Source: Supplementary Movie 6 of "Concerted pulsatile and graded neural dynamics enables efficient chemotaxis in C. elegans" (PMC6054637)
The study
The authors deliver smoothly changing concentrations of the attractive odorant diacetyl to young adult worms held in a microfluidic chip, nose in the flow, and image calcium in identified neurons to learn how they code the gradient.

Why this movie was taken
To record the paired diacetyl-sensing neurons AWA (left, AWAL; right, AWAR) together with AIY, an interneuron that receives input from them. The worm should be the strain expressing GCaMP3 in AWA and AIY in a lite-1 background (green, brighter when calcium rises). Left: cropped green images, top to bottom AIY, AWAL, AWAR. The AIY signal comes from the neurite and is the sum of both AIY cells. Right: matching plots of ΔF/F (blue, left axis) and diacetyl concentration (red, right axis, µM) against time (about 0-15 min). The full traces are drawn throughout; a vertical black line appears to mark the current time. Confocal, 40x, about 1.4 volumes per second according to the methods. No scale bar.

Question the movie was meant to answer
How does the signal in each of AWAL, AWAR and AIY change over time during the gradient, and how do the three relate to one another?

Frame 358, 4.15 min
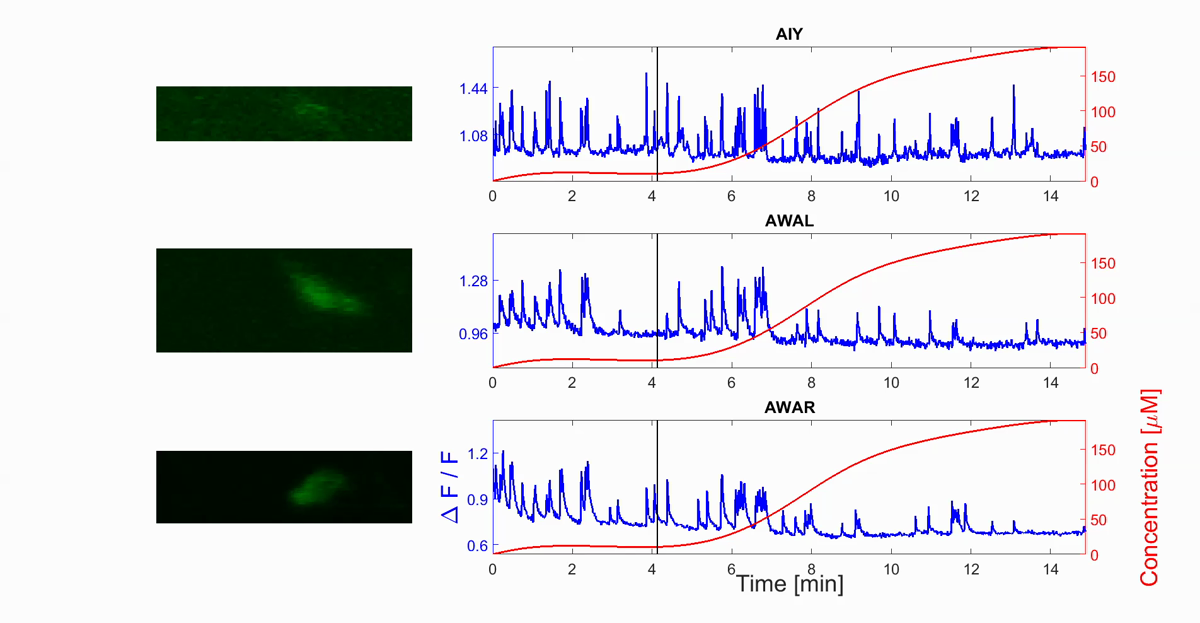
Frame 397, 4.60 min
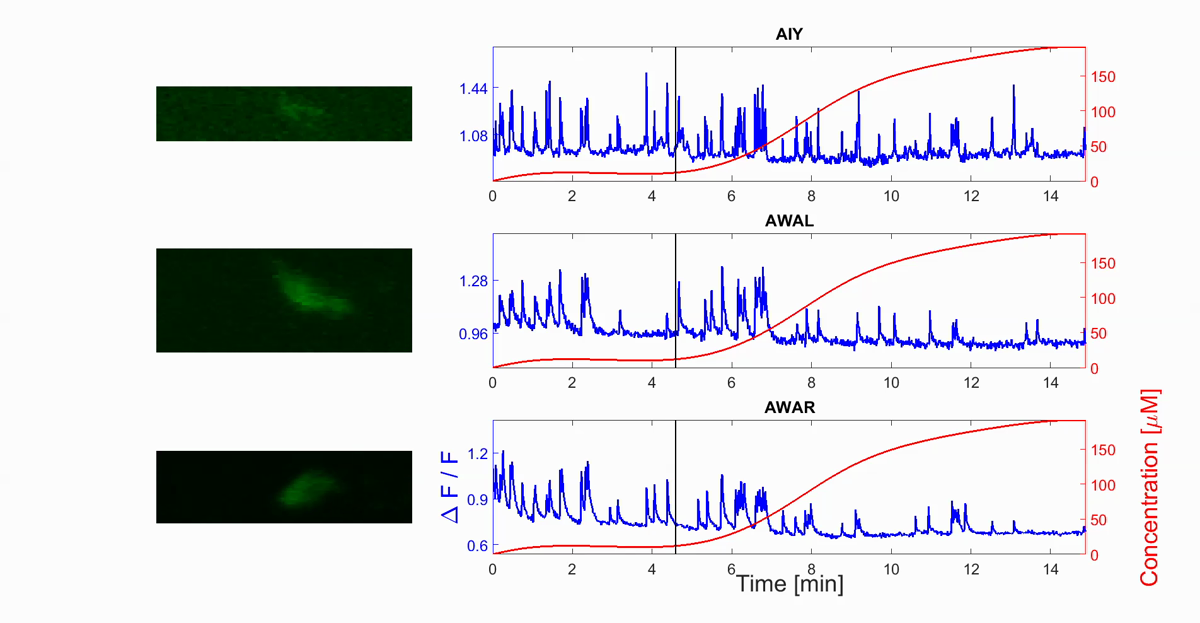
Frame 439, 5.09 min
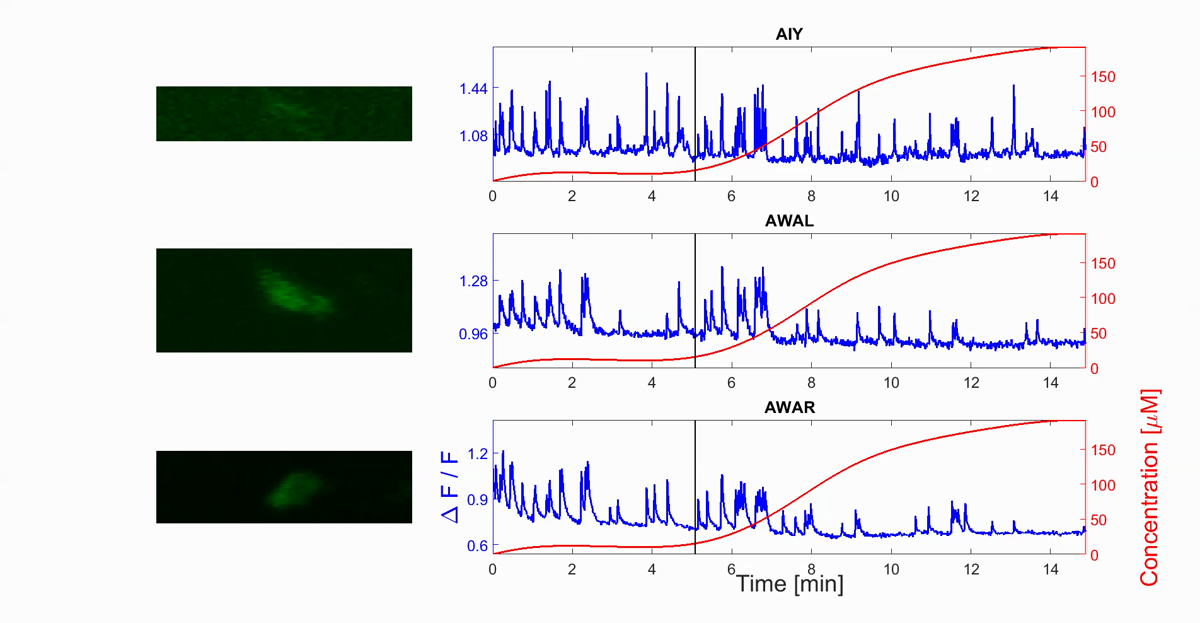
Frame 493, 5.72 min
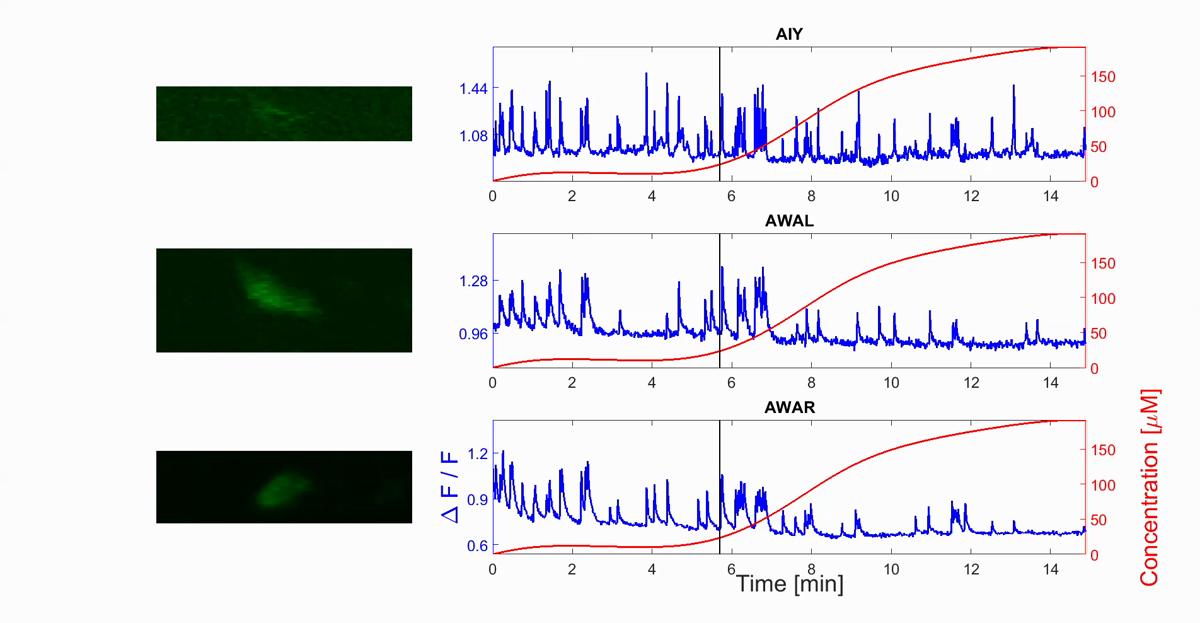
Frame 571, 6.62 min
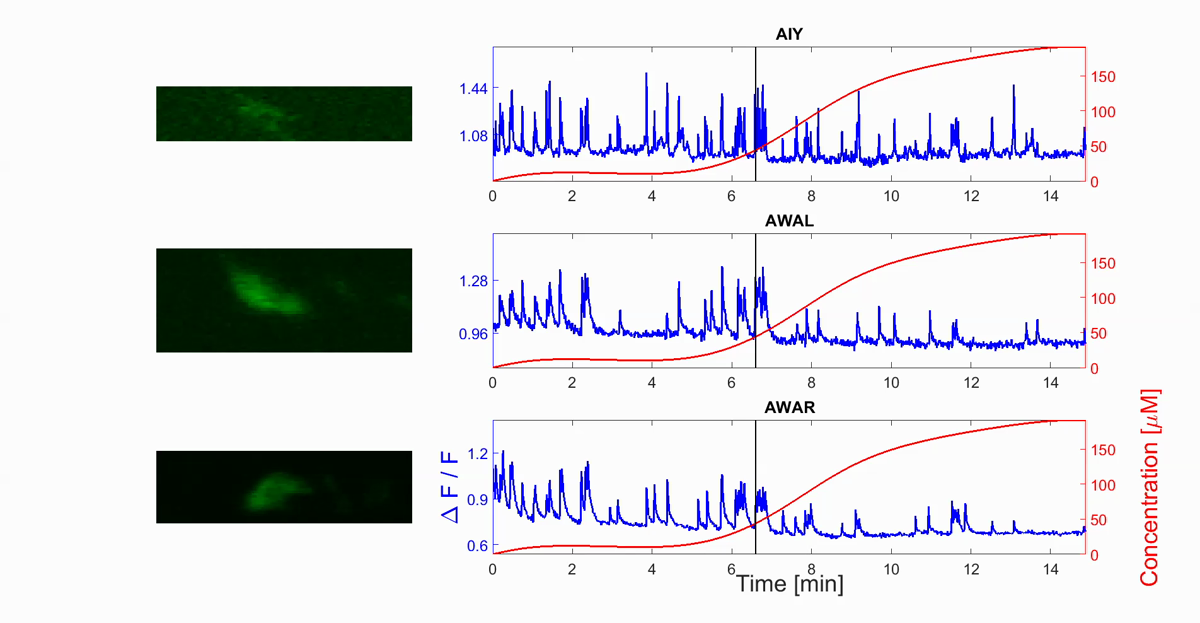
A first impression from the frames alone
AIY's response to AWAR changes several-fold between similar AWAR pulses, in both directions. The traces show AIY's tallest transient with a solo AWAR pulse near 3.9 min, and less than half that for an equally large AWAR pulse about 12 s later. AIY barely answers solo AWAR pulses near 10.6 and 11.85 min, then responds strongly to much smaller ones near 12.55 and 13.1 min. Because the response recovers, lasting synaptic depression or bleaching cannot be the sole cause. Inference: AIY's excitability, or input from other sensory neurons, gates AWA transmission within seconds to minutes. Cell-body calcium may also misreport release at AWA's synapses, and the AIY signal pools left and right cells.

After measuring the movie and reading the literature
One interneuron's answer to equal inputs varies
In one worm, across ten pulses of one odour-sensing neuron (AWAR) alone, the relay neuron AIY responded very unevenly, and its response tended to be larger the longer the opposite sensor (AWAL) had been quiet, though the cause is untested.

AIY, an interneuron that receives input from the odour sensor AWA, was said to answer similar AWAR pulses with several-fold different strength, in both directions. This is one worm and ten events, and the cause cannot be tested here: no AWA axon, separate left and right AIY, other neuron or reference dye was imaged.

The observation holds. In the ten solo-AWAR events the AIY-to-AWAR ratio exceeded 2 in four and was about 1 or less in five. AIY halved between near-equal AWAR pulses at 3.82 and 4.04 min, was weak at 10.6 and 11.83 min, then reached 0.28 and 0.49 for AWAR bumps of 0.07-0.08. Noise ranges for the key pairs do not overlap, and raw crops agree in direction. AIY and AWAR sizes are unrelated (rho 0.03), unlike simulated proportional coupling. However, dropping the three smallest AWAR events gives rho 0.57 (n=7) and a narrower 0.4-2.4 range, and AIY does follow AWA size across all 37 AWA events (0.57). Several weak AIY peaks are near background.

The interpretation is only partly supported. Late large responses exclude bleaching or lasting depression as sole cause. But AIY in solo-AWAR events increases with time since the last AWAL pulse (rho 0.79, p=0.006), robust to dropping any event; corrected for seven predictors p is 0.0545. With amplitudes controlled it persists in all 37 AWA events (0.45), but in the 27 other events alone it is not significant (0.29, p=0.15), and solo-AWAL events do not show it. So a recoverable, history-dependent process could account for much of the variation without outside gating. I withdraw my earlier statement that interval does not matter. Only one of 38 events was AIY-only, at background size, which argues against independent drive. AWAR soma calcium misreporting release, and an AIY crop that mixes processes, remain open, and the 11.83 min failure coincided with a 6 px AWAL shift.

The source paper plots these signals and twelve worms (Fig. 4e, Supplementary Fig. 10) but, in what I read, reports correlation and not gain or history. The nearest paper opened, PMC6894930, shows another AWA target, AIA, responding unreliably to AWA; PMC8139836 shows state-dependent AIY. What is left is a new case of a known kind, with a tentative AWAL-history effect. The test is to repeat the AWAL-interval regression in the eleven other worms of Supplementary Fig. 10 with original traces, then image AWA axons and each AIY separately.

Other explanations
1. AWAR soma calcium misreports release (about 15% as main cause, may coexist). For: the null rests on three small late bumps when AWAR signals had shrunk; processes in the AWAR crop brighten separately from the soma. Against: at 11.89 min soma and processes brighten and the AIY blob does not. Axon not identified: untested.
2. Impure AIY crop or left/right pooling (about 10%). For: gpa-6::GCaMP3 and mod-1::GCaMP3 are both green; different processes light in different events. Left and right templates separate only partly (13.11 min 0.77 to both). Against: AIY decays faster than AWA.
3. Undersampling or noise (<3%): simulated CV 99.9th percentile 0.43 vs 0.68 observed.
4. Motion, focus or bleaching (<5%): shift vs AIY rho -0.06 and -0.02. Against me: AWAL moved 6 px at the 11.89 min failure; z-shift of the neurite cannot be measured. Late large responses exclude bleaching as sole cause.

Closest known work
PMC6894930 (passages opened), Dobosiewicz 2019: nearest. Same: interneuron downstream of AWA responds unreliably to comparable AWA activation, trial to trial. Differs: AIA not AIY; optogenetic or odour steps; variable probability and latency; paired-pulse responses slightly favour the first but are largely independent.
PMC8139836 (passages opened), Ji 2021. Same: AIY neurite sensory response is variable and depends on motor state, also in immobilised worms. Differs: thermosensory; no AWA, no pulse-by-pulse analysis.
PMC6054637 (opened), source: same traces, correlation only.
PMC7322292 (search result, not opened): experience alters sensory-to-interneuron timing.
Left as new: uneven AIY amplitude per natural AWAR pulse, and a tentative link to time since the opposite AWA cell fired.

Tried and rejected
- First draft's 'interval does not predict AIY': withdrawn after checks.
- 'More than tenfold gain': withdrawn as a headline; it rests on two bumps with AWAR 0.07-0.08.
- Log ratio AIY/AWAR also rises with interval (0.69) and time since AWAL (0.77), but the ratio falls with AWAR size itself (-0.60), so AIY peak was used instead.
- Independent AIY drive at 13.54 min: within background.
- AIY leading AWAR: raw hint at 13.11 min; trace onsets agree within one pixel.
- NMF of the AIY crop followed drift. Left/right templates separate partly.
- Motion uncorrelated with AIY. No duplicate frames or saturation.

